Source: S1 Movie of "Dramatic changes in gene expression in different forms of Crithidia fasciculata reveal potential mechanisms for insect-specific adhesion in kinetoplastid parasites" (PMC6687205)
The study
The authors use Crithidia fasciculata, a single-celled flagellated parasite of mosquitoes, as a model for how kinetoplastids attach to surfaces and insect tissue. The parasite has a swimming form (nectomonad, with a prominent flagellum) and an adherent form (haptomonad, rounder, with a much shortened flagellum). They compare these forms in culture and in the mosquito hindgut.

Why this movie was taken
It is part of the basic description of adherent cells in culture. Cells were left to adhere to a poly-L-lysine-treated glass-bottomed dish for 2 h, washed three times with PBS to remove swimmers, returned to medium and sealed under a coverslip. Live differential interference contrast (DIC) imaging, greyscale, with no fluorescent marker shown; one panel, one field. The caption gives one image every 2 min 30 s over 24 h (the methods say every 2 min); the printed clock runs to 001:01:55:26, apparently day:h:min:s, about 25.9 h. Scale bar 10 µm.

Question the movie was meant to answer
What do adherent cells, and any cells around them, do over about a day in culture?

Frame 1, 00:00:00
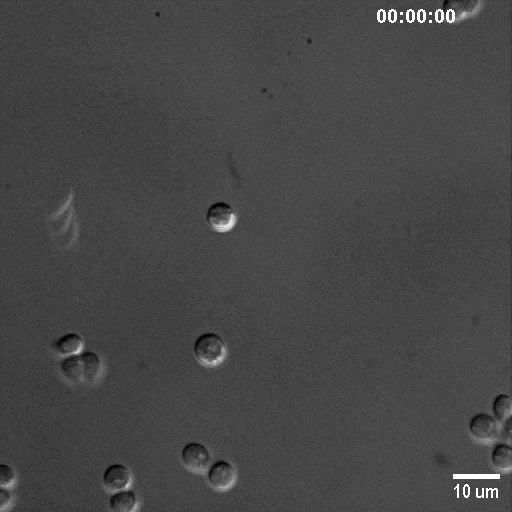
Crithidia fasciculata haptomonads are sitting on the glass after the washes, mostly as compact, rounded cells about 5 to 7 µm across with no flagellum projecting into the medium. In other work on kinetoplastids, a swimmer that touches a suitable surface stops, shortens its flagellum and expands the flagellar membrane into an attachment pad, backed inside by filaments in a hemidesmosome-like plaque. In the mosquito this anchors the parasite to the hindgut lining so that it is not flushed out. Such a pad would lie beneath these cells and cannot be made out here. The poly-L-lysine's positive charge may also help hold them, so a still, round cell is not by itself proof of flagellar attachment.

Some cells stand alone, while others touch in pairs or small clusters. These could be sisters that divided in place during the two-hour settling, or simply neighbours that landed together; one frame cannot tell. The faint, repeated arcs away from the attached cells are probably a swimmer, or a loosely held cell, moving during image capture, which would mean the washes left few motile cells.

The day-long recording can test whether attached cells stay put, grow and divide, and whether their daughters remain adherent or regrow a flagellum and swim off.

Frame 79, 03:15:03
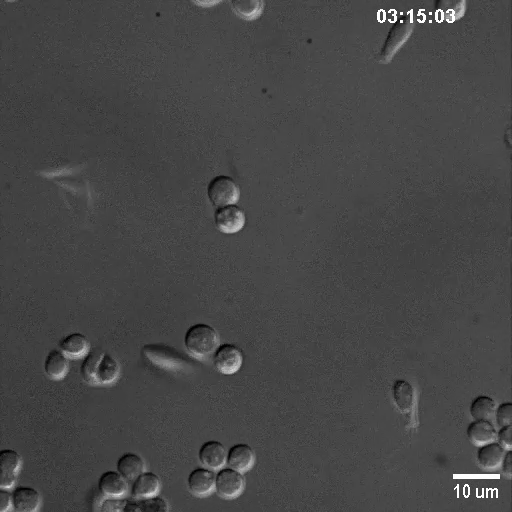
The attached haptomonads are dividing in place, and their daughters mostly stay on the glass beside each other. The lower lone cell shows a furrow by 30 min and is two cells by 1 h 05; the upper lone cell has also become a pair by then. Both pairs are still touching two hours later. The neighbouring pair enlarges, furrows around 1 h 45 and becomes a foursome by about 2 h, so clusters can grow by division, which favours sister cells as the origin of the earlier groups.

In other trypanosomatids, the basal body, kinetoplast and nucleus duplicate before a lengthwise furrow splits the cell. Here each daughter probably inherits or builds its own short attached flagellum, though poly-L-lysine could also hold it.

Anchorage varies: the left-hand trio breaks up by 35 min and its cells shift about. One round cell then settles in that area by about 2 h and divides in place between 2 h 20 and 2 h 55, making the new left pair. It was probably one of the loosened cells.

Division does not need firm attachment either. A drifting cell beside the trio rounds up, becomes clefted by 1 h 05, and by 1 h 15 is two teardrop daughters joined tip to tip, which then part. More elongated, motile cells now pass among the clusters; such free divisions, released daughters or swimmers that survived washing could all supply them.

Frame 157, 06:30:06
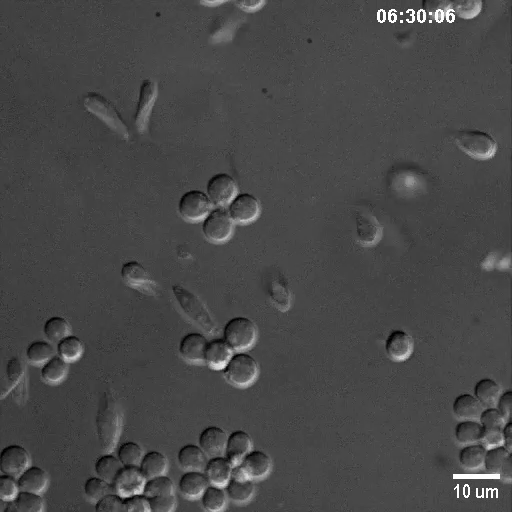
The anchored haptomonads have completed another round of division, in which sisters split nearly together. Both central pairs are furrowing at 04:20 and are foursomes by 04:50; the lower neighbouring foursome reaches about eight cells by 06:00. As their previous divisions were seen by about 1–2 h, a cycle takes roughly 3–4 h. Sisters born together probably run through DNA replication, kinetoplast division and cytokinesis in step, while separate colonies drift apart: the left pair divides only around 06:00.

Daughters stay in contact and spread into rosettes, so growth on the glass does not require a swimming stage. The furrowed cell beside the left pair at 03:15 was gone by 03:20, so it was most likely a dividing swimmer passing by rather than an anchored cell that let go.

Elongated, motile cells are now clearly more numerous. They may be released daughters, multiplying swimmers, or both. Where the glass was bare at 05:10, two joined round cells lie at 05:20 and a single round cell at 05:25, which then keeps its place for an hour. It is probably a newly settled founder, perhaps one sister of a free division. In other work on this species, cells sometimes attach as a pair and one of the two then swims away (PMC11520290).

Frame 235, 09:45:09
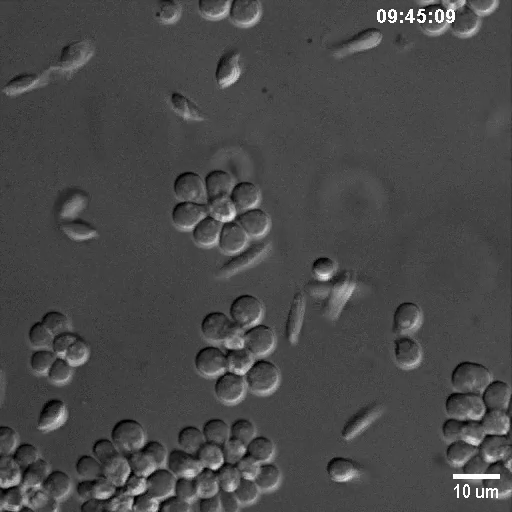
The anchored haptomonads have gone through another cell cycle, again about 3–3.5 h long, with synchrony starting to fray. The lower central foursome begins splitting by about 07:20 and has about eight cells by 08:10; the upper one starts about 20 min later and reaches eight by about 08:30. Within each, some sisters divide before others, as expected if small differences in cycle length accumulate. The lone round cell becomes a pair by about 08:30, and both daughters stay and grow, so a single settled cell can start a colony.

The left foursome shows a different outcome. Its lowest cell splits by 08:50, but both daughters turn teardrop-shaped, swing at their places and are gone by 09:35. Its other three cells then divide and stay, giving about six by 09:45. In other work on this species, a rosette cell can divide into either two attached cells or two swimmers that leave (PMC11520290), and this pair fits the second outcome, though neither daughter is followed afterwards.

Growth is now crowding the glass: neighbouring lower colonies touch, and rosettes hold a cell raised at their centre, probably squeezed upward by its sisters. Swimmers remain common; a linked pair could be dividing or merely touching.

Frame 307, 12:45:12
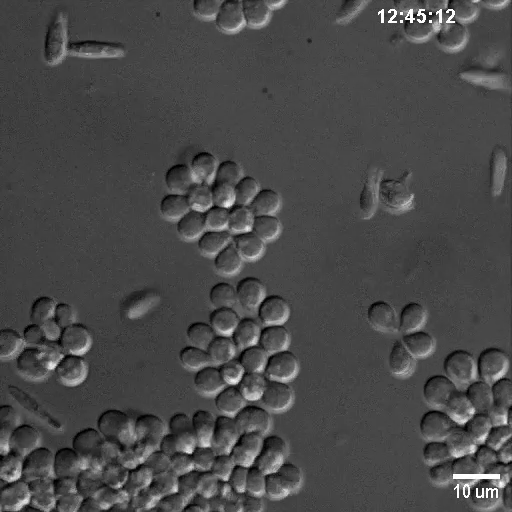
The anchored haptomonads of the two central colonies have completed another full round of division and kept nearly every daughter. The lower colony begins furrowing around 11:00 and goes from about eight cells to about sixteen by 12:45. The upper one starts around 11:30 and reaches about fifteen. The founder's two daughters furrow together at 11:35 and form a foursome by 11:55, their tapered ends later meeting at the middle; these are probably the flagellar ends, though no flagella are resolved. This cycle took about 3.5–4 h, slightly longer than the previous one but close to the first, so crowding and nutrients do not yet clearly limit growth. The left colony lags again: one cell is furrowed at 12:35, and several small new cells appear only at 12:45.

The raised central cells mostly stay in these two colonies, which spread outward rather than shedding them. The lower colonies are merging into a sheet, which the lower central colony now touches. Swimmer numbers fluctuate without a clear rise, so they may come from elsewhere or from their own division.

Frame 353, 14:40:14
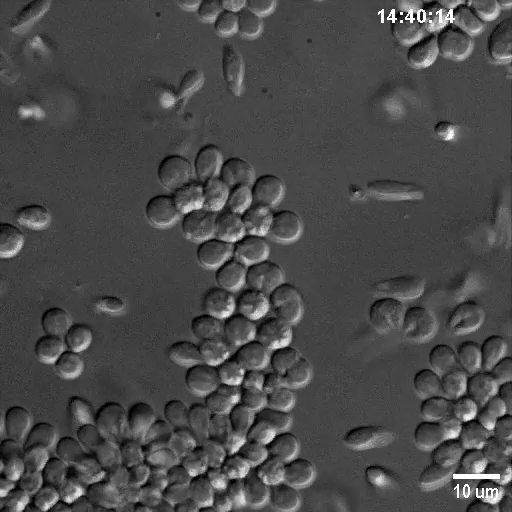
Small colonies are now losing newborn cells, while the large ones grow between divisions. In the left colony, four of six cells divide around 12:35–12:55, but their unusually small daughters disappear one after another and none is left by 13:40. The two cells that had not yet divided stay, and each splits at 13:25–13:40. The foursome that then holds steady is therefore their offspring, not half of each newborn pair. The founder's foursome loses its two lower sisters, one around 13:10, when a cell is blurred by movement at its place, and the other by 14:00, while the two upper sisters stay.

Sisters thus tend to share a fate, which fits rosette cells dividing into either two attached cells or two swimmers. Elongated cells pass close by, but no lost cell can be followed after it leaves; death or weak attachment remains possible. The two remaining founder descendants carry deep clefts at 14:40, probably starting to divide.

The central colonies keep most of their cells, which swell and bridge the gap between them. Furrows are clear on the lower one's outer side by 14:40, roughly 3.5 h after its last round began, so the cycle has not obviously slowed.

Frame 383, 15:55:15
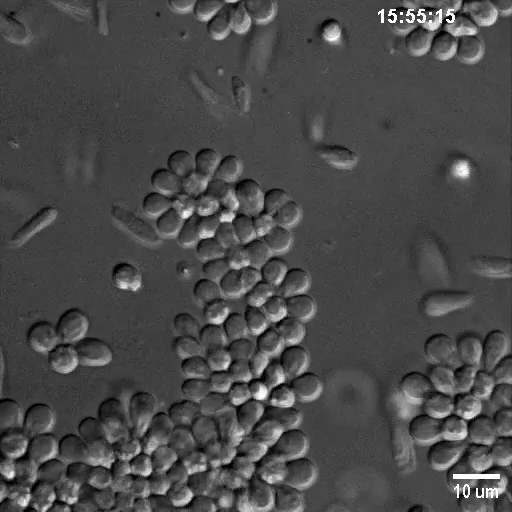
The central haptomonads have gone through another round of division, sweeping roughly from the lower colony to the upper one. Cells in the bridge and lower colony are furrowing by 14:50–15:05; the upper colony's large rim cells split mostly between 15:20 and 15:55, and one big cell there is still undivided. The upper colony last furrowed around 11:30–11:45, so the cycle remains about 3.5–4 h. Smaller daughters now pack the gap, and the two colonies form one continuous sheet.

Some divisions end in departure. The founder's two clefted cells do divide: by 15:00 there are four teardrop-shaped daughters, loosely joined and shifting, and by 15:15 all have gone. A slender cell at the site at 15:05–15:10 was probably one of them. The sheet sheds cells in the same way. On the column's left edge a rim cell is clefted by 15:00 and becomes two small cells, which are blurred by motion at 15:15 and gone by 15:25, with free elongated cells close by. Within minutes of cytokinesis these daughters seem already able to move, so they probably build motile flagella while still held.

The left foursome keeps all four cells, which enlarge without dividing. Swimmers still pass, but none can be traced back to a lost cell.

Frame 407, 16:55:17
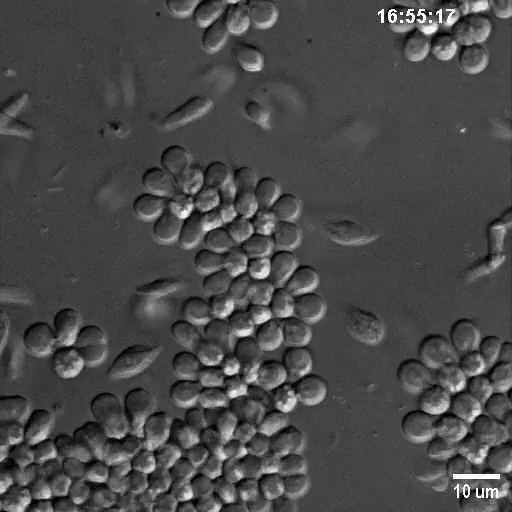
The anchored sheet is still dividing, and its rim again loses attached cells, this time as they lengthen in place. Two neighbouring small cells on the column's left edge become narrower and more pointed by 16:45; at 16:55 only one remains. A free, elongated cell lies close by, perhaps the missing one, although a passing swimmer cannot be excluded. A rim cell at the upper colony's top stretches outward from 16:20 and is gone by 16:50. Cells preparing to leave probably remodel their cytoskeleton and regrow a flagellum, but no flagellum is resolved. Large colony size therefore does not fully protect its members.

Elsewhere, the large undivided upper cell now appears as two, and smaller cells replace the big ones on the lower right rim. In the left foursome, one cell develops a clear furrow by 16:45–16:55, a little over three hours after these four cells were born. The isolated two-lobed cell vanishes by 16:15, so it never settled stably.

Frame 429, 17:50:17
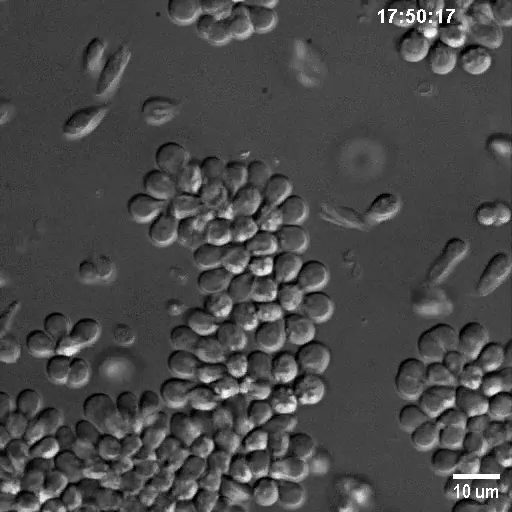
The smaller colonies are now dividing while the central sheet, two to three hours past its last round, is mostly growing. On the neighbouring sheet's upper rim, one swollen haptomonad is cleft by 17:20 and two cells by 17:30; its neighbour stays large. The right-hand colony's enlarged rim cells become two-lobed or split by 17:50, keeping their places.

The left foursome shows division and loss together. All four cells have split by about 17:25, giving eight, one of them raised at the centre. One has gone by 17:35. At 17:40 another carries a thin, bent tip pointing outward, which is blurred by motion at 17:45, and by 17:50 that cell is missing and about six remain. The moving tip is probably a flagellum, so this cell seems to have begun swimming movements while still held at its inner end. The two lost cells are most simply the daughters of the same, right-hand mother, but the crowding makes that uncertain.

The narrowed survivor on the column's left edge stays and rounds up again, so narrowing alone does not predict release, as I had implied. Free two-lobed and end-to-end pairs suggest that unattached cells also divide, though some may merely touch.

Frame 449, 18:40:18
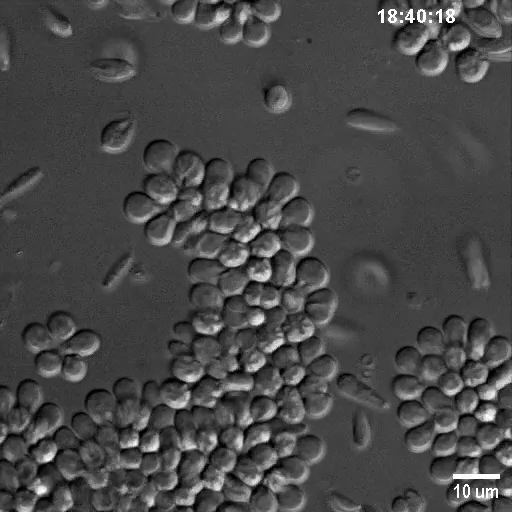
The central sheet of haptomonads is moving from growth back into division, starting patchily at its edges. On the column's left edge, one cell becomes two-lobed around 18:15 and two small cells by 18:20. Both daughters stay attached but look narrow at 18:40, so they can test whether small rim newborns are the ones that leave. On the right edge, a large cell is clefted at 18:10 and two by 18:30, while the one below it carries a fresh cleft at 18:40. These rim cells come about three to three and a half hours after the last round, so crowding has still not obviously slowed the cycle.

The right-hand colony's two-lobed rim cells have separated, and their daughters remain, spreading into a rosette with rounded ends outward. Division therefore does not necessarily break attachment.

The left group now shows five distinct cells. The sixth, raised at the centre, disappears between 18:20 and 18:25, about 85 min after it split from the top cell; that sister appears to stay, so sisters do not always share a fate. Swimmers still pass, and free two-lobed cells recur, consistent with division off the glass, but no swimmer can be traced to a colony.

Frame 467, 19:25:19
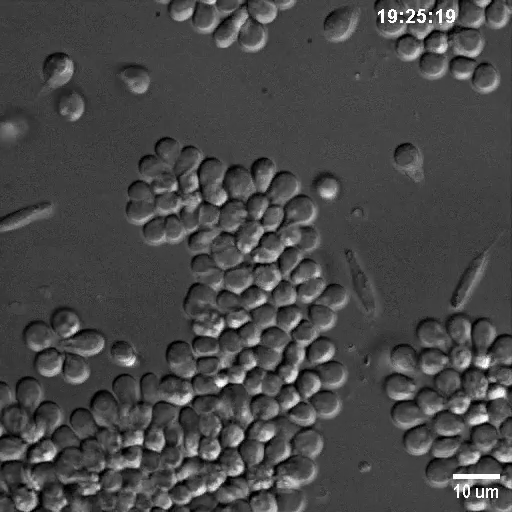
The haptomonad sheet is making new attached cells and losing others, and the rim pair I flagged last time has given the clearest sequence so far. Of the two narrow newborns on the column's left edge, only one is distinct by 18:55, already lengthened; at 19:00 a slender, pointed, swimmer-like cell juts out there, and by 19:05 it has gone. Both daughters have thus left their places within about 45 min of dividing. A matched departure argues against one sister simply inheriting the old attachment. It fits a mother already committed to making swimmers, a division known from other work on this species (PMC11520290), with the daughters elongating, probably by remodelling their microtubule cytoskeleton, before leaving. A visiting swimmer at 19:00 remains possible.

Most divisions still retain both daughters. In the upper lobe, large rim cells are clefted by 19:10 and mostly paired by 19:25, about 3.5–4 h after their last round, so any slowing is slight. The left group keeps five enlarging cells.

A free cell near the right-hand colony now shows a thin projecting flagellum, confirming a nectomonad; rounder, tapered free cells may be intermediates or dividing swimmers.

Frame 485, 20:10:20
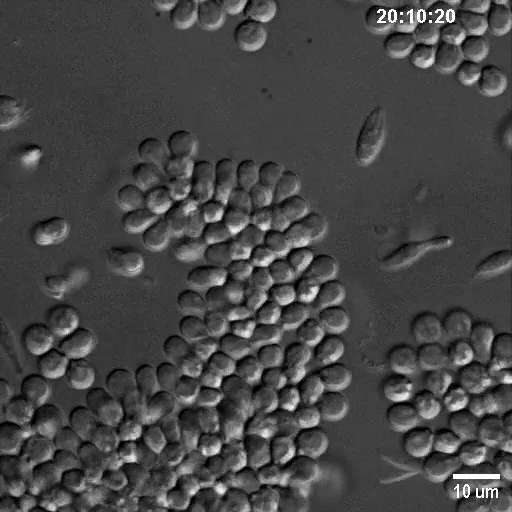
The upper lobe is finishing its division round, and the anchored haptomonads are settling their daughters into place. The paired cells on its left side have separated into rounded cells pointing outward. Along its top, broad rim cells have given way to a row of narrower ones, the last large ones splitting around 20:00–20:10. So the round is more spread out than I implied at 19:25, and the sisters' cycles have drifted further apart. The narrow cells pack side by side like a palisade, probably because each keeps a small attached end while its body is pushed toward free medium.

The swollen cells on the column's left edge have also been replaced by smaller ones that stay, unlike the earlier pair there. The left group's five cells and the right-hand colony remain essentially undivided, still between divisions.

The lone cell beside the left group left by 19:30, so it had not settled. At 20:00 a tapered, flagellated-looking cell reaches toward the right-hand colony but is gone by 20:10; this looks more like a visit than attachment.

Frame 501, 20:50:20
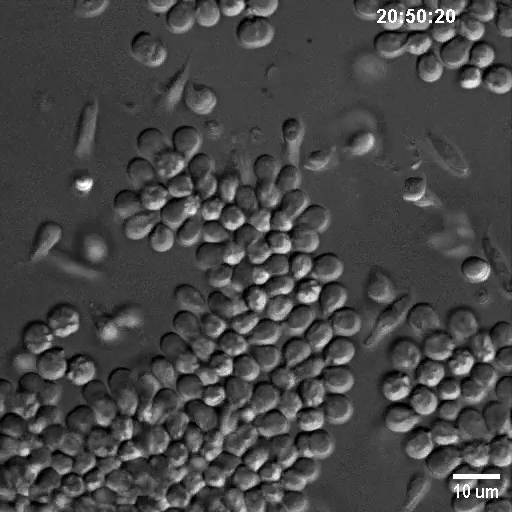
The upper lobe is now shedding haptomonads from its rim. Its palisade holds until 20:40, but by 20:50 the row is broken, two or so cells are missing from the middle, and a rounded cell is stretched outward on a narrow neck from the edge. That shape suggests a cell still held at one end while pulling free, though an arriving swimmer could look similar. My claim that these daughters were settling was therefore premature. The column's left edge loses cells too: one looks drawn out at 20:40 and is gone ten minutes later. In the left group, one of five cells gives way at 20:40 to an elongated shape, and four remain.

Release soon after division probably reflects loss of attachment plus remodelling toward swimming; crowding might contribute. More free cells crowd the medium, and several rounded ones carry clear furrows at 20:40, strengthening the case that unattached cells divide. Meanwhile, large cells inside the right-hand colony are splitting in place, so growth on the glass continues.

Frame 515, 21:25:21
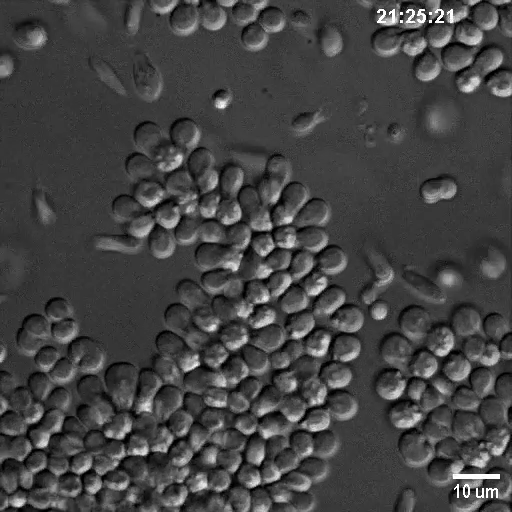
The left group of haptomonads has gone through another division round. Its top cell is already two at 21:05, the lower middle cell splits by 21:20, the left one is two-lobed, and the fourth carries a cleft at 21:25, when about seven bodies are present. This comes about 4 h after the group last divided at 16:55–17:25, so losing sisters has hardly slowed the survivors. Whether these daughters hold on is the next test, since this group shed cells after earlier rounds.

The upper lobe is mostly regrowing: its rim cells fatten and fan outward. The cell on the narrow neck was gone by 20:55, which fits release but also a brief visitor. A neighbouring rim cell is narrow and blurred at 21:10 and missing by 21:15, so shedding continues at a lower rate. Along the column's right edge, large cells keep their places without dividing, while smaller cells now fill the inside of the right-hand colony.

Free cells with deep clefts recur, again favouring division off the glass.

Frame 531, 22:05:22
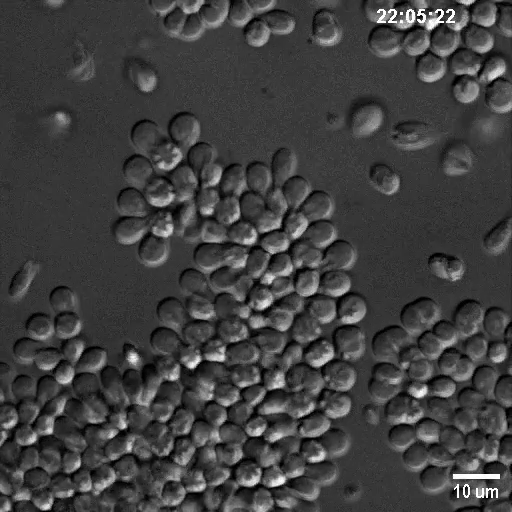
The right-hand colony's rim haptomonads are now dividing, about 3.5–4 h after that rim last did, so a day of growth has barely lengthened the cycle. A large lower rim cell has become two by 21:45. The one in the middle is furrowed by 22:00, and its neighbours above are broad and two-lobed by 22:05. The interior cells split earlier, so this colony's round has also lost synchrony.

The left group passes its first test: about eight cells remain attached 40 min after dividing, and the two-lobed one has largely separated. Its daughters may still leave, since earlier losses sometimes came later. Where the sheet meets that group, one broad wedge-shaped cell is replaced by narrow, side-by-side cells around 21:40–21:50, probably its daughters.

The upper lobe keeps nearly all its rim cells, which fatten and fan outward, so shedding has paused there; release seems to cluster after division. The column's right-edge cells keep swelling, and one looks squared-off by 22:00, possibly approaching cytokinesis.

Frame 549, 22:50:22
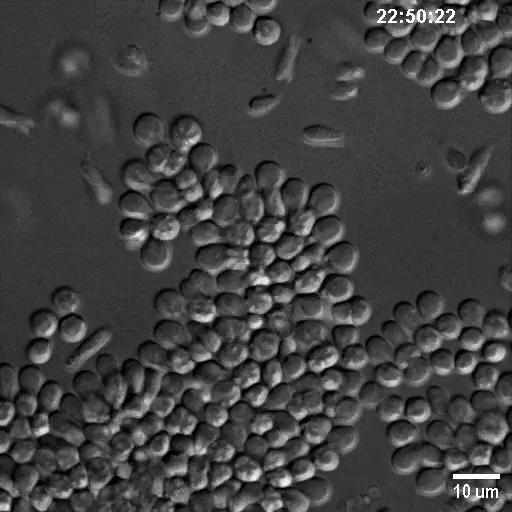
The left group of haptomonads has failed its second test, and its sisters can be followed. All eight cells are present at 22:10, but only four at 22:15, with an elongated, swimmer-like cell beside them. The missing four are both daughters of the two lower mothers; both daughters of each upper mother stay and fatten. Whole sister pairs thus shared a fate, 35–60 min after division. That argues against one sister keeping an inherited attachment while the other fails, and fits mothers committing to either two attached or two swimming daughters. Four departures within 5 min suggest a shared trigger or a mechanical knock; the lost cells were not followed afterwards.

The upper lobe shows a release most directly. One rim cell lengthens from about 22:20, juts out as a slender body still touching the rim at 22:30 and is gone at 22:35. Its lobe last divided more than two hours before, so departure is not confined to newborns.

The right-hand colony instead keeps most daughters. Its broad, two-lobed rim cells have split, and as the newborns spread outward the colony meets the central sheet by about 22:30. The column's right-edge cells are also dividing: the squared-off one has been replaced by smaller cells, and its neighbour is clefted at 22:50.

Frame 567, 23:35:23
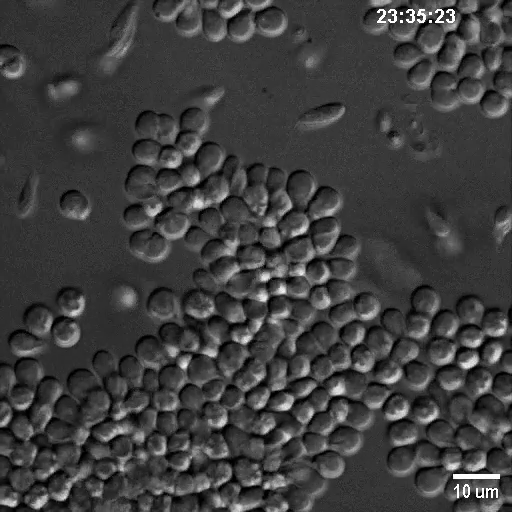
The upper lobe's haptomonads have re-entered division, 3.5–4 h after their last round, so even a crowded, day-old sheet still cycles at nearly its early pace. Its left rim cells swell until about 23:10, then the outermost becomes heart-shaped by 23:20; by 23:35 it and at least two others are clearly two-lobed. Large cells along the top rim and column's right edge have also split or carry fresh partitions. These newborns will test whether shedding again follows cytokinesis.

On the column's left edge, one broad cell is clefted at 23:00 and two small cells by 23:10, but both shrink back from view and only one is distinct at 23:35. The other may have detached or been pushed beneath its neighbours.

The left group's four survivors remain, though one has been drawn out to a taper since about 23:20, perhaps loosening. A cluster of vesicle-like fragments near the far colony may be a lysed cell, so death could explain some losses.

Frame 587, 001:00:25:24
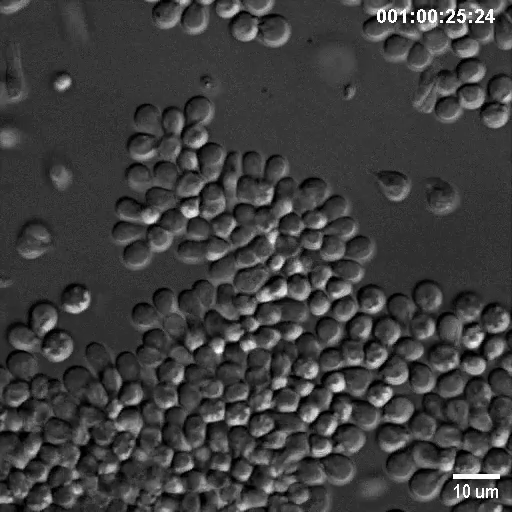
The upper lobe's haptomonads have finished much of this round and so far keep most of their daughters. The two-lobed left-rim cells have largely separated by 00:00, and the newborns fan outward as distinct ovals. Shedding is not obvious there, but earlier losses mostly came within an hour of division, so their test is still running.

At the notch on the column's left edge, a large rim cell shows a partition at 23:50 and is two attached daughters by 00:00. Its granular neighbour flattens, broadens and is clefted by 00:25. The small newborn above them, the one still distinct at 23:35, dwindles and is no longer visible by 00:10, about an hour after its birth; it may have detached or been covered.

The far upper colony shows both fates side by side. One rim cell splits at 23:40 into two rounded daughters that stay. Its teardrop-shaped neighbour gives way by 23:55 to slender, moving bodies that look like a pair; movement continues at its place, and the place is nearly empty by 00:25. This is probably a division into two swimmers, though visitors could contribute.

The left group's four cells stay and swell. The tapered one has filled out, so my suggestion that it was loosening now looks weak. Among free cells, a teardrop with a pointed end and a two-lobed body suggest intermediate and dividing forms.

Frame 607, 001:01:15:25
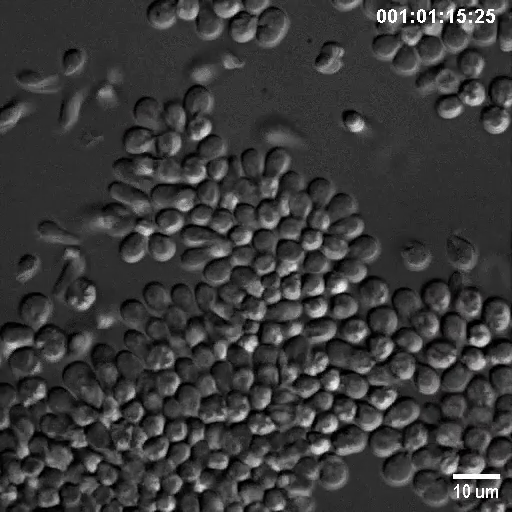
The upper lobe's haptomonads are now reaching the unstable stage that follows division. Their left-rim newborns hold as neat ovals until 00:40, but by 00:50 the rim is disordered. By 01:00–01:10 it contains slender, overlapping bodies that change position, and at 01:15 one blurred, elongated cell projects outward. This is about an hour or more after cytokinesis, matching earlier shedding, and suggests newborns elongating and beginning to beat a flagellum while loosening. A clear net loss cannot be counted, and visiting swimmers remain possible: elongated free cells became abundant by 00:40, before the rim was disturbed, so this rim cannot be their only source.

At the column's notch, the clefted granular cell has become separate ovals that remain attached, so release is local rather than general. The left group's four mature cells also stay and enlarge through passing swimmers, still without clear division about four hours after their last round. A sharply cleft free cell again favours division off the glass.

